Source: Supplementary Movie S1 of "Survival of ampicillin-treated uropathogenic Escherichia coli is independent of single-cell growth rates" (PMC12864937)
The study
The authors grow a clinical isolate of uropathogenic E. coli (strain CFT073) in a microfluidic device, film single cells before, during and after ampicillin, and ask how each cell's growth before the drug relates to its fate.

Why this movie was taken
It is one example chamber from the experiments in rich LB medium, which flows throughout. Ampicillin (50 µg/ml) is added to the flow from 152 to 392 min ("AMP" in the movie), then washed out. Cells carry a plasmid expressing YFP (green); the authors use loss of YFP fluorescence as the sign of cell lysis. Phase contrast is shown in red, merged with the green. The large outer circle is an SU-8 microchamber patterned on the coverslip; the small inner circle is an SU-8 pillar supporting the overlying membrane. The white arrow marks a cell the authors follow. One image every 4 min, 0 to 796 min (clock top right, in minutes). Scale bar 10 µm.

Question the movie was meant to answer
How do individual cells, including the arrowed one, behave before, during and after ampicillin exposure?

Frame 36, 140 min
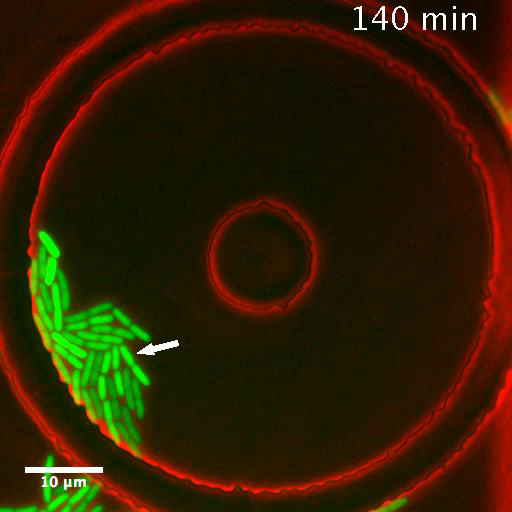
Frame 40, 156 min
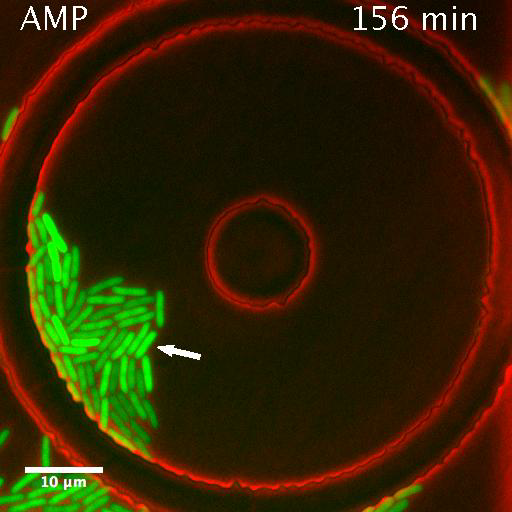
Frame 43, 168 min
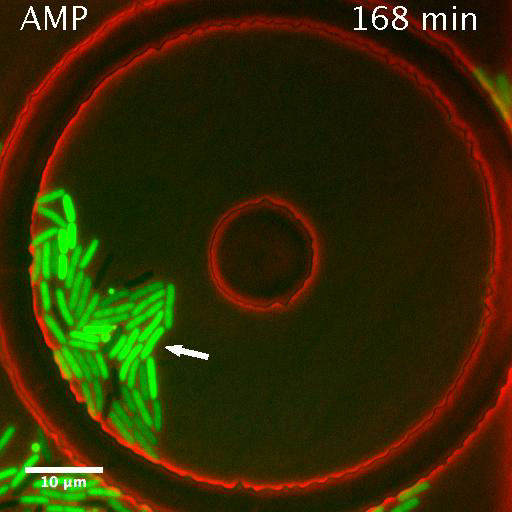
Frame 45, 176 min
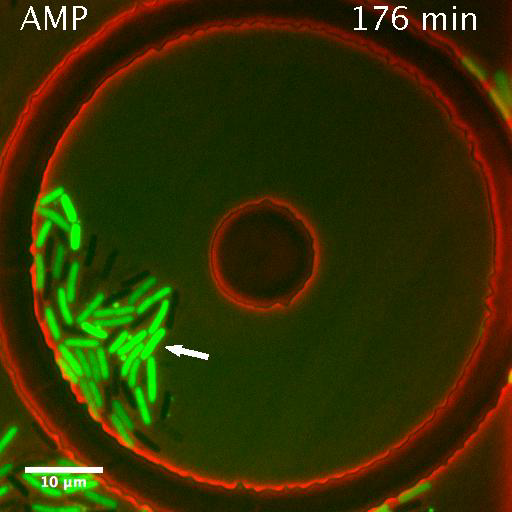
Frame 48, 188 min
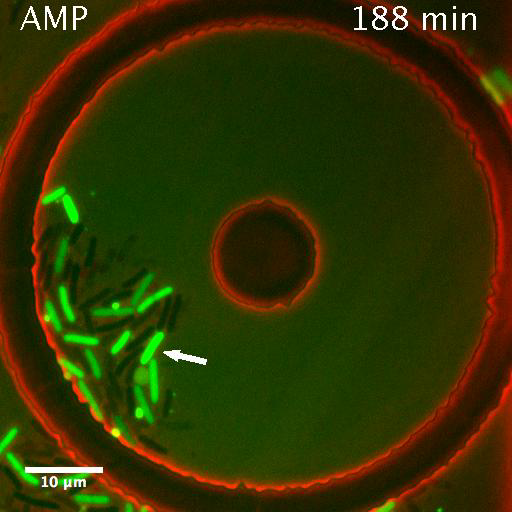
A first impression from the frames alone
The only survivor was growing before the drug, stopped under it, and lagged nearly two hours after washout. Seen: the arrowed cell's mother divides by about 140 min. The arrowed cell lengthens into the first ~12 min of ampicillin, then stays near 4.6-5 µm until about 500 min, although washout was at 392 min. It gives two daughters by about 552 min. Inference: survival here did not need pre-existing dormancy; the arrest began during exposure. The lag is much longer than drug clearance by flow should take, so it probably reflects replacement of acylated PBPs, repair or exit from deeper dormancy. One cell cannot give a frequency.

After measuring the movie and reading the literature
Ampicillin survivor grew beforehand, paused, and restarted late
The one bacterium in this chamber that survived ampicillin was growing as fast as its doomed sister before the drug, stopped lengthening 12 to 16 minutes after the drug was switched on, and restarted only about 100 minutes after washout, as the paper already reports for a larger set of survivors.

What cannot be tested here comes first: the cause of the long lag, and whether growth arrest protects. What follows concerns one survivor in one chamber.

That survivor was an ordinary growing cell. Its mother divided between 136 and 140 min, and although the newborn cell swung round sharply in the next two frames, it can be followed at the colony edge above its sister. From 144 to 160 min it lengthened at 1.32 per hour, a doubling of about 31 min. Its sister did the same, and four other tracked cells grew at 1.19 to 2.11. The sister was gone by about 216 min. Slow growth before the drug does not explain survival of this cell.

Under ampicillin it kept growing until about 164-168 min and then held one length, with a slope within half a percent per hour of zero. The first reader is right about this, but it tells less than it seems to. Of seven tracked cells, six had stopped lengthening by 172 min and one had not. Two other rods sat at constant length from 208 to 300 min and were then lost at 324-340 min. Arrest is therefore not enough for survival.

After washout at 392 min the cell stayed flat for about another 100 min. Growth restarted at 494-500 min by a broken-stick fit, with the two measures first exceeding baseline at 492 and 508 min. The halves separated in the mask at 564 min.

Lag differs widely in the other movies. The S2 survivor rose gradually and passed its baseline roughly 5 h after washout. In S5 the arrowed cell, already constricted, restarted about 8 min after washout, while a second cell in the same chamber waited 70-90 min. A clearance delay shared by the chamber would not give both, though those are two cells and the second one's earlier growth was not filmed. Replacement of blocked wall enzymes, repair and deeper dormancy remain inference.

The source paper already reports this. Twenty of 24 survivors grew normally beforehand, pre-drug rates did not differ, and growing survivors had a median lag of 218 min. Fig. 1a shows this chamber and Fig. 2a plots plateaus that outlast the drug; the Fig. S2 image was not seen. Umetani and colleagues describe the same in laboratory E. coli, including a growing persister that resumed division about 6 h after removal. Fang and Allison link delayed wake-up to drug dose and efflux. The observation is real and is the paper's own result.

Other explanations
1. The survivor was already slow before the drug. Contradicted for this cell: 1.32/h, equal to its sister. About 3%. Only six tracks were complete, so the whole colony was not compared.
2. Tracking swap at frames 36-38. Unlikely: position above the sister and at the edge is kept. About 3%. All six tracked cells were growing, so a swap with any of them would not change the conclusion.
3. The lag is slow drug clearance through the cellulose membrane. Made unlikely as the whole cause by 2 survivors in one S5 chamber restarting at different times. It was not measured directly in S1, and the second S5 cell's pre-drug state is unseen. About 10% as the main cause.
4. Display or threshold artefact. Unlikely: two thresholds agree on timing, and the same measure finds the clear regrowth. About 2%.
5. Resistant progeny. Not tested in S1. The paper reports lysis on re-exposure, and in S5 most progeny are gone by 540 min, though at least one bright rod remained.

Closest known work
PMC12864937 (source, opened): same finding with 24 survivors, including the lag. Nothing in the given observation is left as new.
PMC12074638 (Umetani et al., eLife 2025, opened at passages): wild-type E. coli in a membrane-covered chamber device; most ampicillin persisters from exponential culture were growing before; one growing persister suppressed growth under the drug and resumed division about 6 h after removal. Differs in strain (MG1655 and MF1) and drug dose.
PMC10090945 (Fang & Allison 2023, opened at passages): single-cell wake-up after ampicillin, slower after higher drug concentration and helped by efflux. Differs in starting after treatment; a possible explanation for the lag, untested here.

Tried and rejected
Pre-drug slowness of the survivor (rejected). Background green as a marker of washout: it rises from about 160 min as cells lyse and hardly falls after 392 min, so it does not track the drug. Near-duplicate frames: none detected. Automatic tracking gave only six complete tracks over 144-160 min, so a whole-colony comparison was not possible. Searches on PBP recovery and post-antibiotic effect gave nothing closer.

